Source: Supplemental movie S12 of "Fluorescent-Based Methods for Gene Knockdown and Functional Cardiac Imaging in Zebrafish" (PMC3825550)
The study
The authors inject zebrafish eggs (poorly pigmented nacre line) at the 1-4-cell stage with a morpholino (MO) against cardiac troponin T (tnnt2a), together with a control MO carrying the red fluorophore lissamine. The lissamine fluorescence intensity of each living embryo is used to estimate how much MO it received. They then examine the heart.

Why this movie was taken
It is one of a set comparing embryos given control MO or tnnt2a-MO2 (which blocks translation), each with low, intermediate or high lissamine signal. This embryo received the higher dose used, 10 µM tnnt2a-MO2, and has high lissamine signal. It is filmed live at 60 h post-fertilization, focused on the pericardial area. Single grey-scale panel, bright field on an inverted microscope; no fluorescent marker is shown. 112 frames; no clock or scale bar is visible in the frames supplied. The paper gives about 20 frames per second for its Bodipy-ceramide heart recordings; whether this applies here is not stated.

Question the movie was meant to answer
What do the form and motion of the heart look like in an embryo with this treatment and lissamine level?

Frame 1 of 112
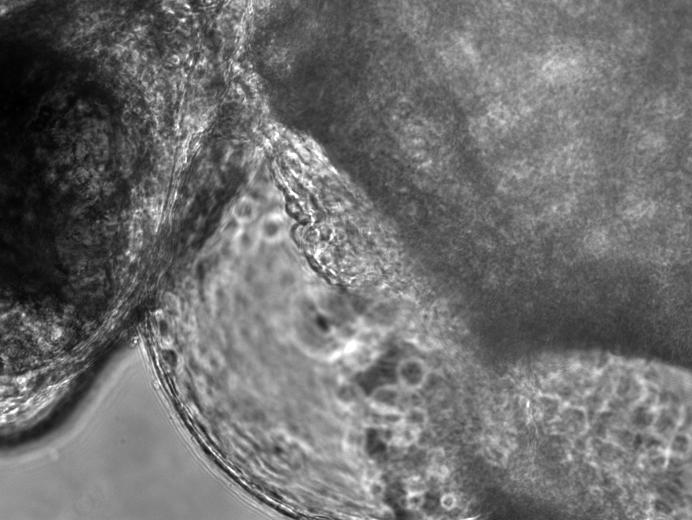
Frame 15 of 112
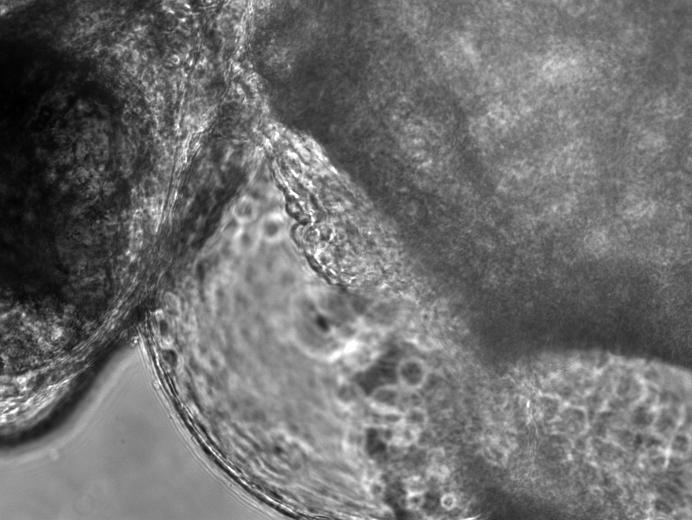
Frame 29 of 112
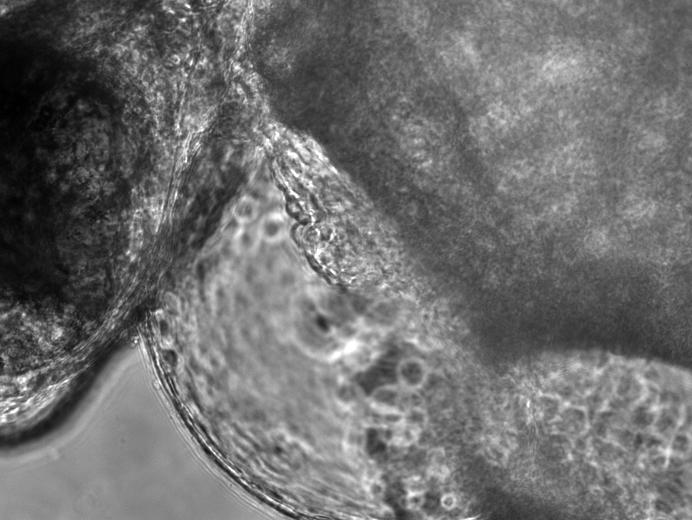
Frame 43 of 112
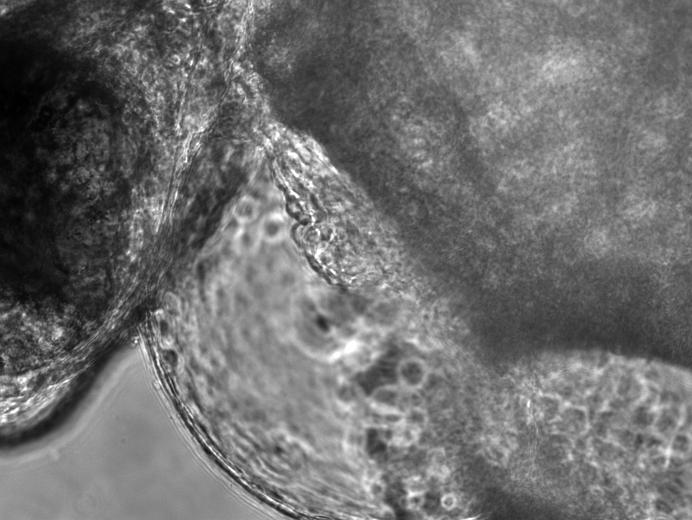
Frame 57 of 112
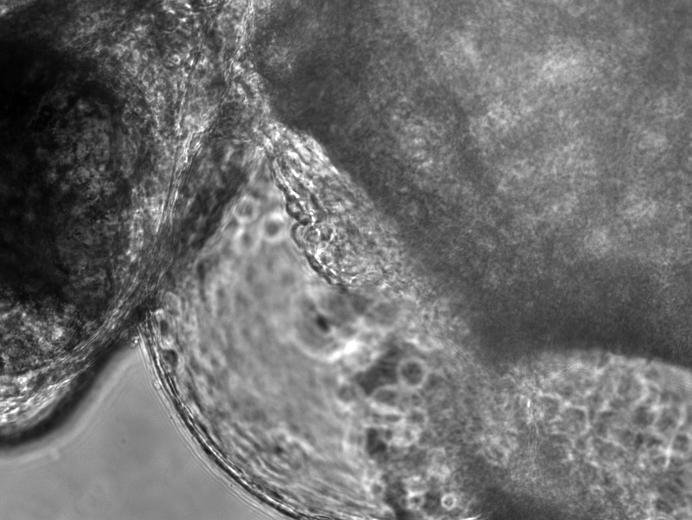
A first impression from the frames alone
A heart that looks silent may still rock rhythmically at a sub-visible scale. By eye the band keeps the same outline in every frame supplied. The earlier measurements found nine leans toward the cavity, spaced about 12.7 frames apart, each less than one hundredth of a cell's width, and head and wall barely shared them. The known result is that troponin T loss silences the heart while calcium transients can continue. The inference is that a few working thin filaments, or a troponin-independent response to calcium, still turn each transient into a trace of force. If so, plain bright field could report pacing in hearts scored as silent. A fixed video-compression cycle would repeat at a whole number of frames and should not be confined to one tissue, but the displacement is small enough that this needs excluding on the raw data.

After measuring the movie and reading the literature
"Non-beating" troponin-knockdown hearts still move rhythmically
In all three zebrafish examined whose hearts the authors called non-beating after cardiac troponin T knockdown, the heart still moves rhythmically by a few hundredths of a pixel, too little to see by eye, although the cause of the motion was not tested.

What could not be tested comes first: no null mutant, myosin inhibitor, calcium record, uncompressed file or stopped heart is available, so the cause of the motion and its link to calcium remain open.

The motion itself is there. The heart in S12 looks still, but once slow drift of the embryo is removed the cell-rich band swings with a period of 12.71 +/- 0.05 frames and an amplitude of about 0.03 pixel, R2 0.92. All nine leans claimed by the first reader are present. Head, yolk and pericardial wall show 0.0002 pixel or less at this period, and none of 120 (overlapping) patches elsewhere exceeded R2 0.17 at any period. Artificial motion of 0.03 pixel was recovered fully in the head but only a quarter of it in poorly textured yolk cells, so that tissue is a weak reference.

It occurs in 3 of 3 opened movies that the paper calls non-beating: S12, S11 (10.95 frames, R2 0.84-0.91) and S6 (about 12.9 frames, R2 0.32-0.80, the weakest). The same analysis finds visible beats in control S9 and weak morphants S5 and S10. Against an instrumental origin are confinement to the heart and different periods. Against my reading are a weak compression-block component at 12.4 frames in S12 and faint sharing by head and wall in S11, about a tenth of the heart's motion.

In S12 the yolk-side end leads by about 1.2 frames over five of five bins, and displacement peaks mid-band. That suits spread from the venous pole, as the calcium wave does in arrested tnnt2a mutants, but anatomy is presumed, local shortening was not resolved, and passive lag is possible. At 20 frames per second, not stated for these movies, rates would be 94, 93 and 110 per minute; the paper plots about 107 for partial morphants and 129 for controls.

The likeliest cause is ordinary: knockdown leaves some troponin T. The paper shows residual message at the highest lissamine level and reduced protein, though not for these embryos. The nearest opened work, a degron study, found weak contraction after strong Tnnt2a degradation and suggested residual message. Troponin-T-independent force is not excluded; null mouse hearts were scored noncontractile.

The source paper does not report the motion; its Fig. S2, which shows this embryo, was not supplied. My searches found only hearts called arrested. What is left as new is narrow: three morphants scored non-beating are not mechanically silent, and plain bright field shows it.

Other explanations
1. Troponin-T-independent force, or another troponin T isoform, at each calcium transient: about 12%. For: calcium waves persist in arrested tnnt2a mutants and calcium is raised in morphants. Against: residual tnnt2a is simpler; null mouse hearts scored noncontractile, sih has no heartbeat, though neither was tracked at this scale. Not separable here.

2. Passive rocking by a better-contracting neighbour out of focus (atrium, sinus): about 8%. For: the yolk-side end leads; the motion is mainly bowing with very little measured strain (gradients about 1e-4 or less), so local shortening is not shown. Against: amplitude peaks inside the band and falls at both ends; tissue just below has 0.003 px or less. In S6 the map follows the chamber ring. It would still mean some part of the heart contracts.

3. Codec, lamp or camera cycle: under 2%. Against my reading: a weak blockiness component at 12.4 frames exists, close to the heart period. For rejecting it: confinement to one tissue, different periods between movies, brightness dips near 19 frames with correlation -0.10, and band-brightness modulation (0.029) below that of empty medium (0.122). The uncompressed recording is not available.

4. Stage vibration, drift or a pump: under 1% (head, wall and yolk do not share it in S12).

5. Jaw, gill or skeletal movement: under 1%; the head in S12 and the head-jaw box in S6 are still at the period. In S11 the head (0.0038 px, R2 0.30) and wall (0.0055 px, R2 0.49) do share it faintly, about a tenth of the heart's 0.042-0.046 px, read as tissue pulled by the heart.

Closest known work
PMC10801847 (opened, passages): nearest in kind. Strong Tnnt2a degradation leaves weak contractility, which the authors attribute to residual wild-type tnnt2a mRNA. Left as new: a paced motion far below visibility in morphants already scored non-beating.
PMC3825550 (source, opened): same hearts, dose-graded weak to non-beating; calls these three non-beating.
PMC6918781 (opened, passages): calcium wave from venous to arterial end in "completely arrested" tnnt2a mutants at 72 hpf; no mechanical motion reported.
PMC11118826 (opened, passages): tnnt2a morphant hearts arrested by fractional area change ("completely abolishes"), with bradycardia and larger calcium transients; not described as sub-pixel.
PMC2441440 (opened, passages): Tnnt2-null mouse embryo hearts noncontractile.
PMC406391 (opened, passages): sih embryos establish no heartbeat.
PMC4048602 (opened): no relevant passage returned.
PMC8771564, PMC7005164, PMC4974548: listing only, not opened. Sehnert 2002 is cited by these papers but was not read.

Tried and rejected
Codec, lamp flicker, drift and stage vibration as sources. Bulk brightness change at the heart period: no larger than in empty medium. First injection control, spoiled by unsubtracted drift, replaced in a check. A period-22 feature near the S11 heart: weak, not pursued. For S5 the restricted search returned 10.05 frames, a harmonic; the spectrum peak is near 20. Phase gradient as conduction velocity: rejected, since scale and frame rate are not stated and a passive lag would look alike.

